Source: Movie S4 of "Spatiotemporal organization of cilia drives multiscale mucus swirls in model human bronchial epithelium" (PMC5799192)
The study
The authors grow human bronchial epithelium at an air-liquid interface (basal, goblet and ciliated cells, apical side facing air), from control subjects and patients with asthma or chronic obstructive pulmonary disease, plus some commercial cultures. They measure how ciliary beating relates to transport of mucus or fluid over the surface.

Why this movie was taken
To test what the cilia do to surface fluid without native mucus. Mucus was washed off with PBS containing 10 mM DTT, then PBS rinses, and replaced by a very thin layer (a few microns) of dilute 1-µm red fluorescent latex beads in PBS. Fluorescence microscopy, shown in grey: the bright signal is beads; cells and cilia are not labelled. Single panel, the central part (about 2 mm) of one culture chamber. The donor group is not stated. 50 frames, printed clock 0.0 to 24.5 s, about 0.5 s apart. Scale bar 200 µm.

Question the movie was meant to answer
Do beads on the mucus-free surface move, and if so along what paths, and how does this vary across the field?

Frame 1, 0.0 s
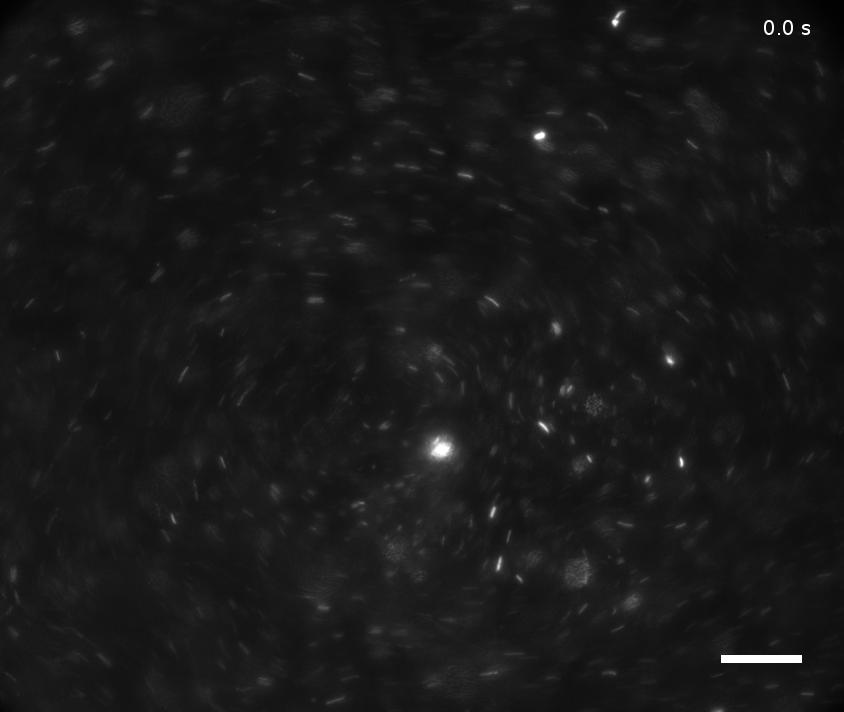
This is a human bronchial epithelium whose multiciliated cells, themselves unlabelled here, push the liquid lying over them. In such cultures basal cells renew the sheet and goblet cells secrete mucus. Each ciliated cell carries a few hundred motile cilia, in which dynein arms burn ATP to slide the axonemal microtubules, typically around ten times a second. The power stroke is extended and the recovery stroke bent, so each cycle gives a net push. Directed transport then depends on neighbouring cells aligning their strokes, through planar polarity and also through feedback from the flow: in similar human bronchial cultures, moving mucus turns stroke directions toward its own path over about a day (PMC7242329). With the mucus gel cut by DTT and rinsed away, the experiment asks what order the cilia impose on a thin, watery film.

The cilia already appear to be driving that film, because many beads smear into short streaks during the exposure. Streak orientation turns with position, lying crosswise above and below the centre and steeply at its flanks, so the fluid probably circulates in one vortex around a millimetre or more across. A single frame cannot give the sense of rotation. The intense spot near the centre is probably a bead aggregate, and the diffuse discs are probably out-of-focus beads or clumps.

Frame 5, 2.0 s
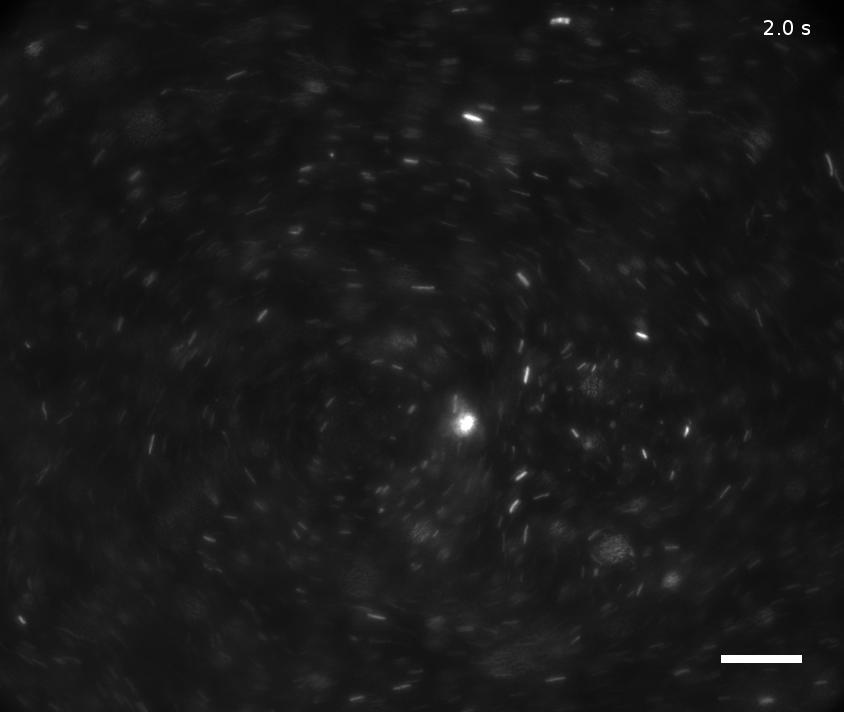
The cilia are driving the film as one counterclockwise vortex: beads above the centre travel leftward, those on the left flank move down, those below move right and those on the right flank climb. A film only microns thick has almost no inertia, and viscosity would stop a leftover swirl in under a millisecond, so this flow must be renewed at each moment, most simply by ciliated cells whose power strokes follow the curve. The beating itself is not visible here.

The large central aggregate rides the flow up and to the right at about 40 µm/s, which places the vortex centre somewhat to its upper left. Several bright beads above the centre cover 70–90 µm/s, while some on the right flank manage only 25–45 µm/s. A few there drift up and rightward as nearby beads turn left. Ciliated cells are probably sparser or less well aligned beneath that patch, though bead height or clump size could also slow them.

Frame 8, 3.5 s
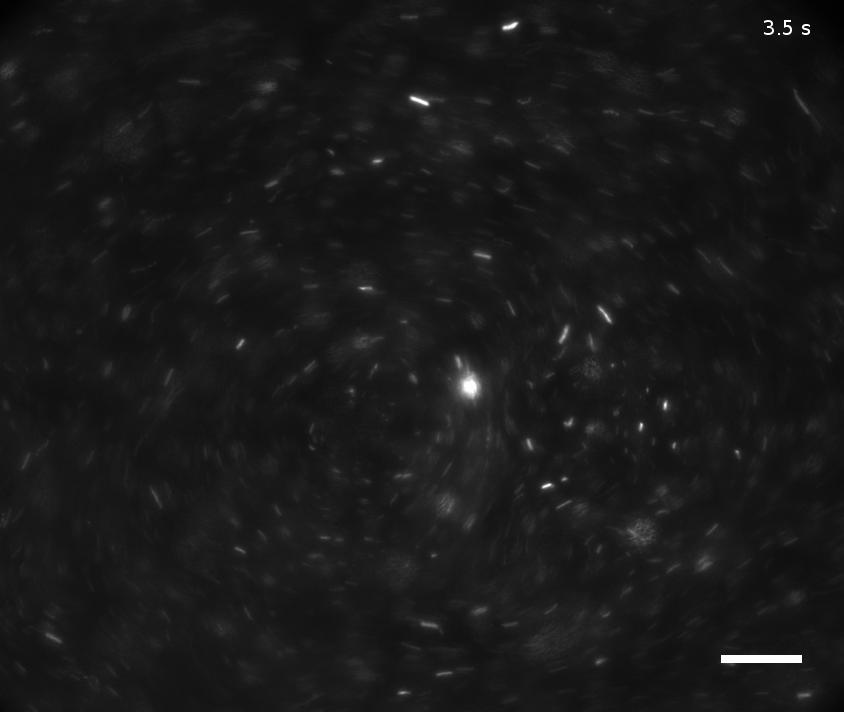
The cilia keep the vortex turning at a steady pace: tracked beads above, left of and below its centre mostly cover 65–75 µm/s, the quickest 80–95, and one at the far right edge about 110 µm/s. The slowness of the right flank belongs to a local patch, a few hundred microns wide, just right of the large aggregate, where beads make only about 30 µm/s. Two neighbouring beads part at its lower left: one climbs with the vortex while the other veers right. Beyond the patch, one bead swings up and rightward as another comes in leftward, and the gap between them closes from about 300 to 110 µm. Beads inside lose speed, one almost stopping, which weakens clump size as the explanation, though a change in height remains possible. Nearly all of them still climb, in the vortex's own sense, so the cells there are probably poorly ciliated or pushing weakly rather than working against the swirl, and the film is driven mainly around them.

The aggregate speeds up from roughly 45 to 75 µm/s and begins curving left, presumably entering more strongly driven fluid.

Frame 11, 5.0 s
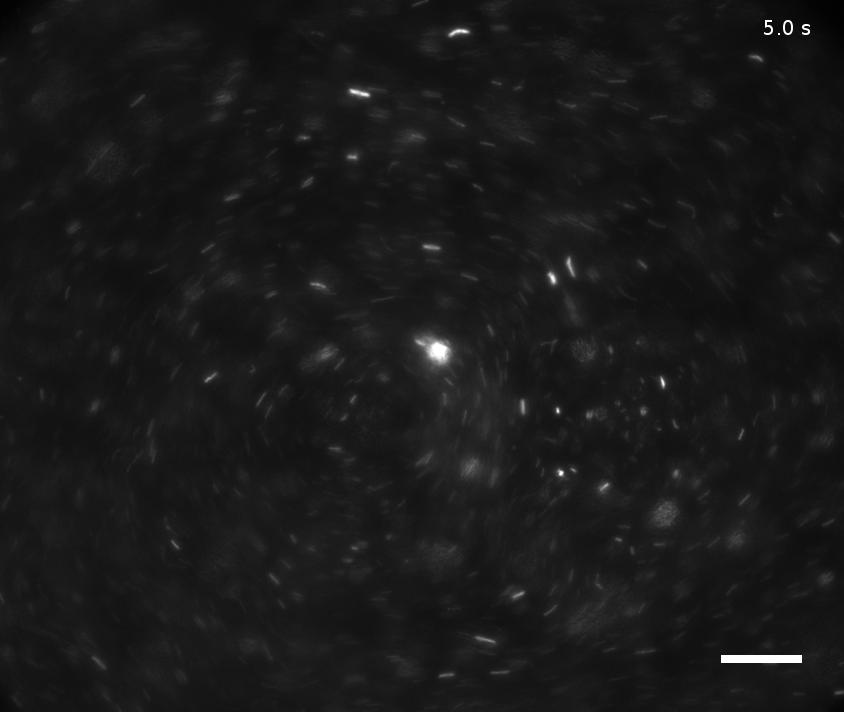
The cilia seem to set the speed of the film locally rather than turning it like a rigid disc. The aggregate now arcs up and left at about 65–90 µm/s, a curve that puts the vortex centre roughly 220–240 µm to its lower left. Beads two to three times farther out mostly travel no faster, at about 55–95 µm/s, whereas in solid rotation speed would rise in proportion to radius. Probably most ciliated cells push with similar strength, and only the stroke direction turns from place to place.

The patch to the right stays weakly driven. The bead that veered into it slows to about 30 µm/s, while its former neighbour climbs along the edge at 60–65 µm/s, and one bead there traces a tight hook, which hints at conflicting strokes over a few cells. Above the patch, the two approaching beads close to about 55 µm and both head up and left, so flow passing around the patch rejoins the vortex. One then slows sharply, perhaps over weaker cells or by changing height.

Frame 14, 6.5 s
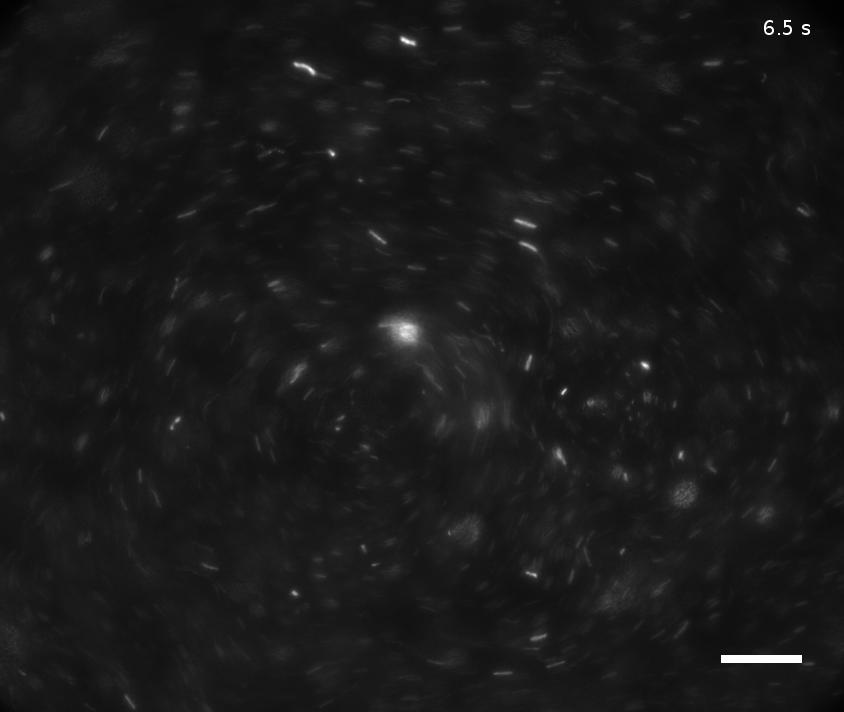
The cilia hold the vortex steady: beads left of, below and above its centre still mostly cover about 55–80 µm/s, the quickest 85–100, and the aggregate swings from up-and-left toward leftward at roughly 65 µm/s, keeping about the same distance from the centre.

Above the weak patch, the bead that had slowed recovers from about 50 to 85 µm/s, while its companion, some 60 µm away, runs at 100–115 µm/s. Both curve left into the vortex. Such a brief slowdown fits crossing a few weakly driven cells, although a dip in height would look similar.

Slow transport is not confined to that patch. Above and left of the aggregate, one sharp bead makes only 20–40 µm/s between lanes moving at 90–100 µm/s. A faint particle near it leaves a zigzag trace, possibly shaken by cilia tips stroke by stroke, or simply a tumbling clump. If the former, some slow beads may travel low, near the cilia.

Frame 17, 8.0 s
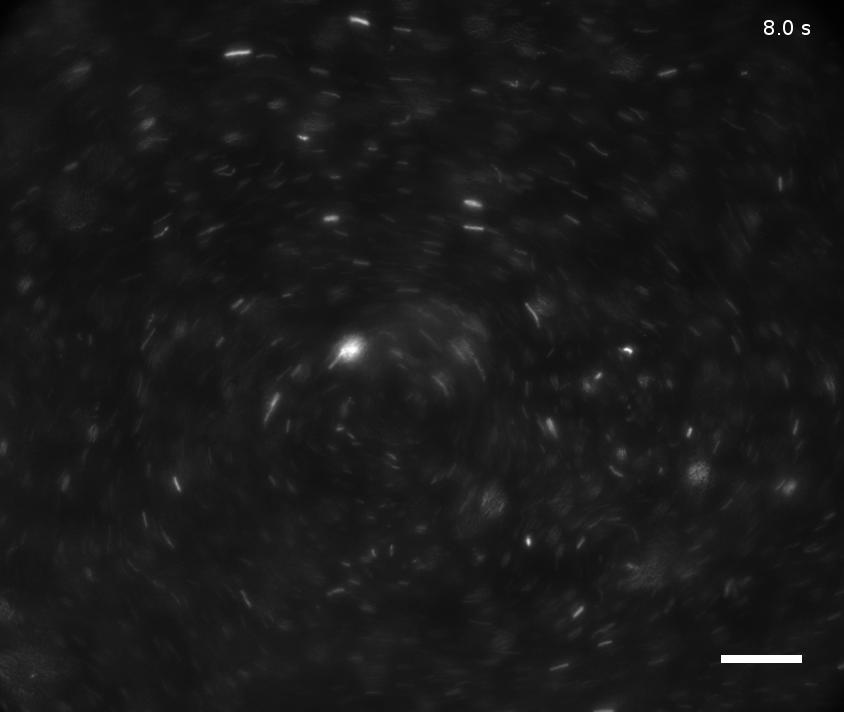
The ciliated cells still drive a nearly flat speed profile, broken by a slow core and the weak patch. The aggregate quickens to about 95 µm/s as it bends from leftward to down and left. That turn implies a radius near 180 µm, tighter than my earlier 240 µm. Beads much farther out go no faster: most make about 55–75 µm/s and the quickest 95–110, while sharp beads nearer the centre manage only about 20–40 µm/s, presumably because strokes from opposite sides cancel there.

At the patch's left edge, the climbing bead first drifts slightly right, then swings up and left and speeds up from about 75 to 105 µm/s, rejoining well-aligned flow. Inside, one bead moves right at about 60 µm/s while another comes left at about 40, closing from roughly 215 to 95 µm. A change in height alone would not readily reverse direction, so opposed strokes or a local eddy look more likely.

The slow bead above the vortex reaches about 50–60 µm/s on a kinked path, perhaps close to the cilia tips.

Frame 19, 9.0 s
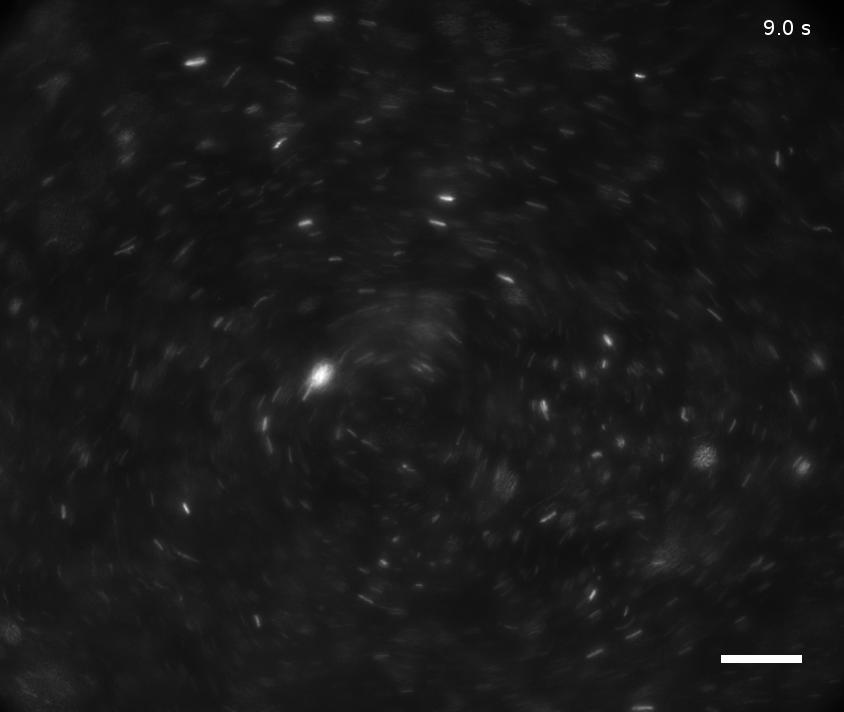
The ciliated cells keep the main swirl driven while, inside the weak patch, two opposing streams turn together. The bead coming left at about 55 µm/s bends up and left, and the one that had been moving right now climbs at only 35–40 µm/s. Their gap narrows from about 95 to 60 µm. Liquid converging in a film this thin has to escape sideways or bulge upward, so the shared turn suggests the streams merge and leave toward the vortex. This strengthens the case for conflicting strokes or an eddy, rather than bead height alone.

The bead that left the patch's edge now arcs up and left at 100–120 µm/s, so strong, aligned drive probably begins within a few cells. The aggregate holds about 95 µm/s as it turns further downward. Drive is still uneven elsewhere: two beads about 60 µm apart above the centre travel at roughly 65 and 90 µm/s, and several on the left flank at only 60–70. The slow kinked bead quickens to about 80 µm/s, so it was not permanently hindered.

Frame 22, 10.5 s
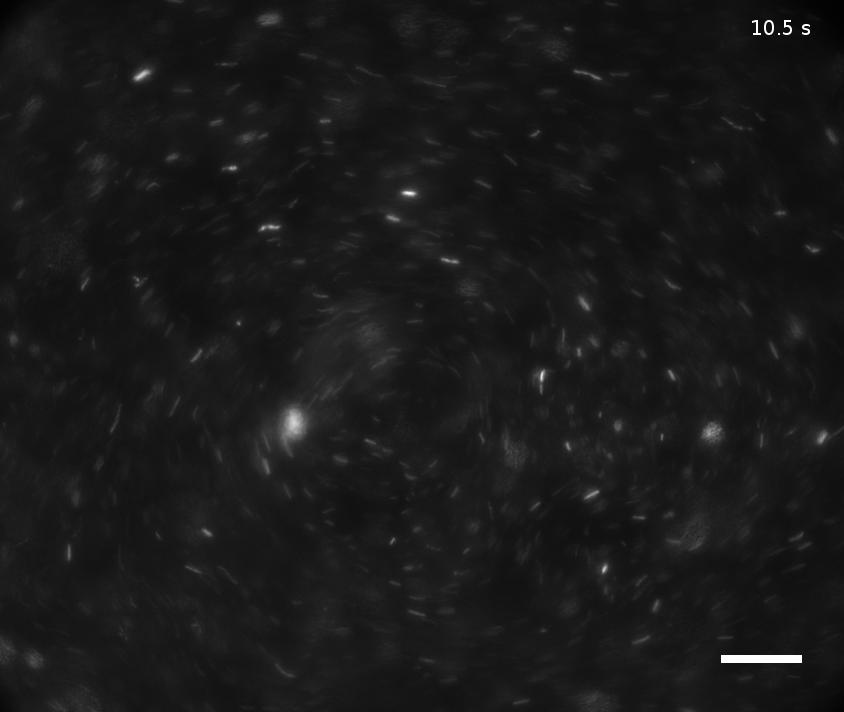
The cilia keep the vortex steady, but individual beads move in fits and starts. Above the centre on its left, one slows to about 50 µm/s and leaves bent traces, then recovers to about 85. Farther out to the upper right, another quickens from about 45 to 125 µm/s, its trace becoming long and wavy. Their neighbours hold their pace, so the changes are probably local: brief contact with the cilia tips, or passage over cells that push differently.

The liquid leaving the weak patch is being drawn into the vortex. The leading bead of the pair speeds up from about 55 to 75–80 µm/s, while its apparent partner stays near 40. Their gap widens from about 60 to 100 µm, as expected where drive strengthens downstream.

The aggregate turns nearly straight down at about 90–95 µm/s, some 250 µm left of the centre. Nearer the centre, a sharp bead almost stops, then creeps right at about 45 µm/s, so the core remains slow.

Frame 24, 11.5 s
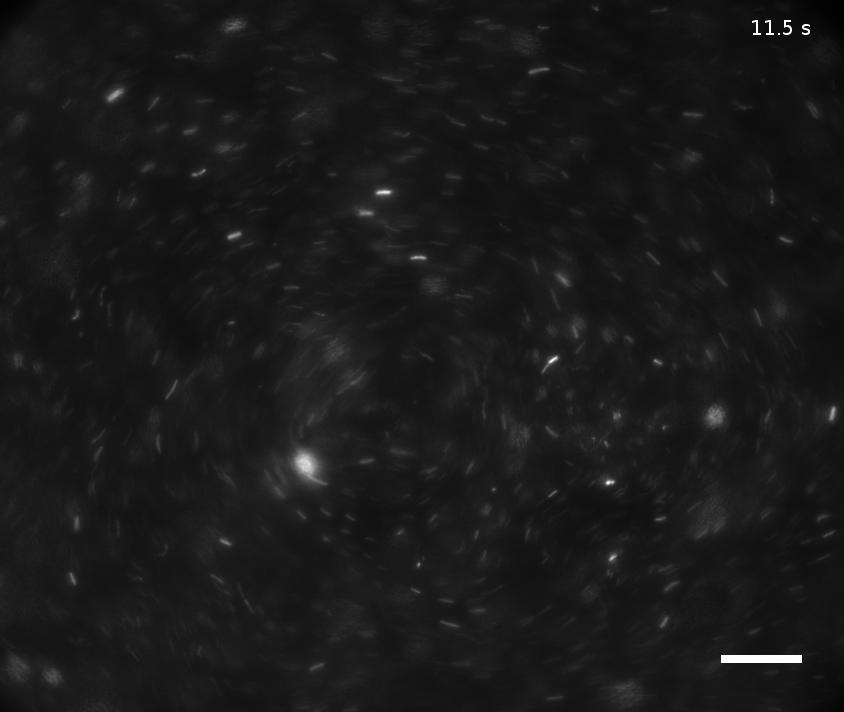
The cilia keep the vortex turning, and fluid along its right flank again divides at the edge of the weak patch. A bright, tailed bead there bends from upward to up and right at about 50 µm/s, while another higher on the same flank climbs up and left at about 80. A bead also parted this way at 3.5 s, so the branching probably reflects a lasting arrangement of the ciliated cells, not a passing eddy. Just below, a bead entering the patch slows from roughly 60 to 45 µm/s and its streak shortens, as expected over sparse or opposed strokes.

The aggregate holds about 100 µm/s and starts turning right, with a thin strand swinging ahead of it, perhaps leftover mucus or strung beads. Two faint beads inside its path move right at about 65–70 µm/s, so the slow core is probably narrower here than I implied. Drive stays uneven: about 65–80 µm/s just above the centre, but about 125 near the upper edge.

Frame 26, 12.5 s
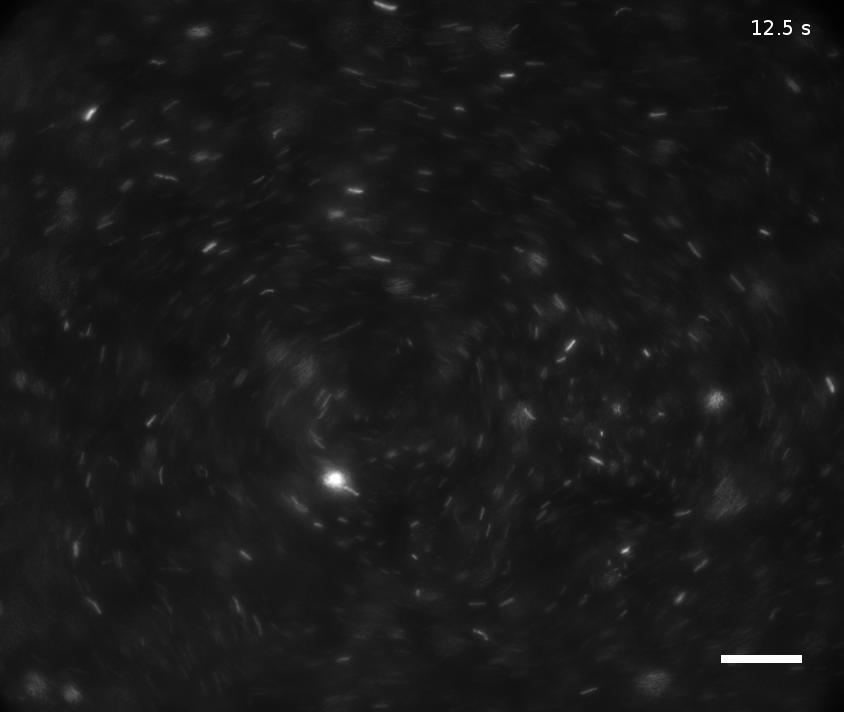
The ciliated cells still hold the same swirl, and the aggregate has now swept nearly three quarters of a turn since 0 s. It bends from down and right toward rightward and slows from about 100 to 75 µm/s, as it heads back toward the region where it travelled at only about 40 µm/s early on. If it slows further there, the weak drive belongs to those cells and not to a passing flow. Its strand still points ahead.

In the lower part of the weak patch, the bead I saw slowing recovers from about 50 to 85 µm/s, turns up and left, and leaves a longer streak, so that slowdown was brief. Deeper inside, a speckled clump makes only about 15 µm/s. The patch is thus probably a mosaic, with effective cells among sparse or weak ones.

The tailed bead at the branch continues up and right at about 60 µm/s. Its tail now appears as a separate streak some 40 µm behind, so it was probably a second bead, perhaps pulled away by uneven flow.

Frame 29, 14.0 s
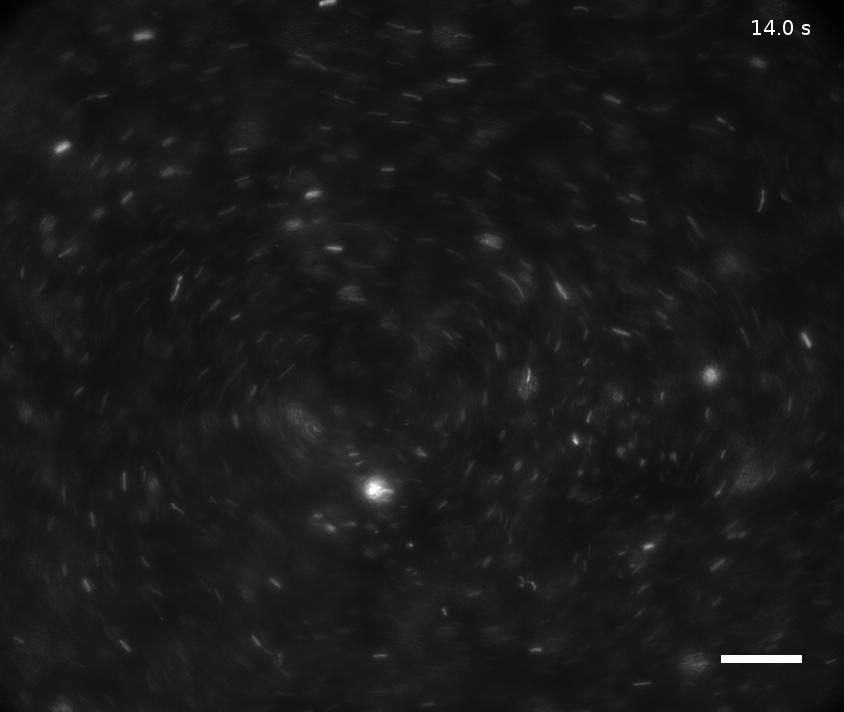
The cilia bring fluid leaving along the branch back into the vortex, so the branch I called a split looks more like a detour. The leading bead there turns from up and right to straight up, then up and left, quickening from about 75 to 100–115 µm/s as its streak lengthens. A bead took a similar path at 8 s, which suggests a stable boundary where weakly driven cells give way to well-aligned ones.

The lower bead inside the patch instead falls from about 85 back to 45 µm/s while still heading up and left, with a shorter streak. This second slowdown supports a mosaic of cells, though bead height could contribute.

The aggregate now moves almost due right at a steady 70–75 µm/s, so it has not yet tested whether the slow stretch persists. Its strand turns with it and stays roughly ahead. Around the patch, fluid still climbs: about 55 µm/s on its left, 45 on its right, and 85 near the field's edge.

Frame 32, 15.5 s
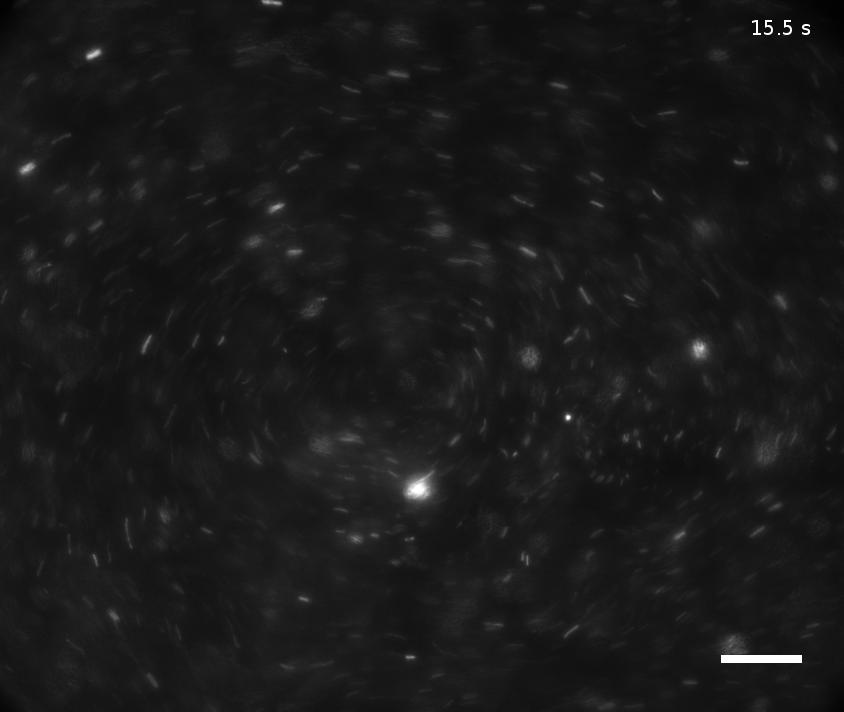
The ciliated cells keep the vortex turning around a slow core. A faint clump there creeps up and slightly right at only about 20 µm/s, while the aggregate some 270 µm away travels right at 60–80 and a left-flank bead descends at 100–105. Opposing strokes probably cancel near the centre. The aggregate still has not slowed as it did at 2 s, but its strand swings to point up and right, suggesting the liquid just ahead already climbs.

In the weak patch, the bright bead drops from about 50–55 µm/s to 10 or less, and its streak shrinks to a round point. A diffuse clump roughly 170 µm to its upper left keeps climbing at about 50, so the stall is local: a stagnation point between opposed cells, or a bead briefly caught on the surface or residual mucus. At the patch's upper-left edge, an incoming bead instead quickens from about 80 to 95 µm/s as it joins the vortex.

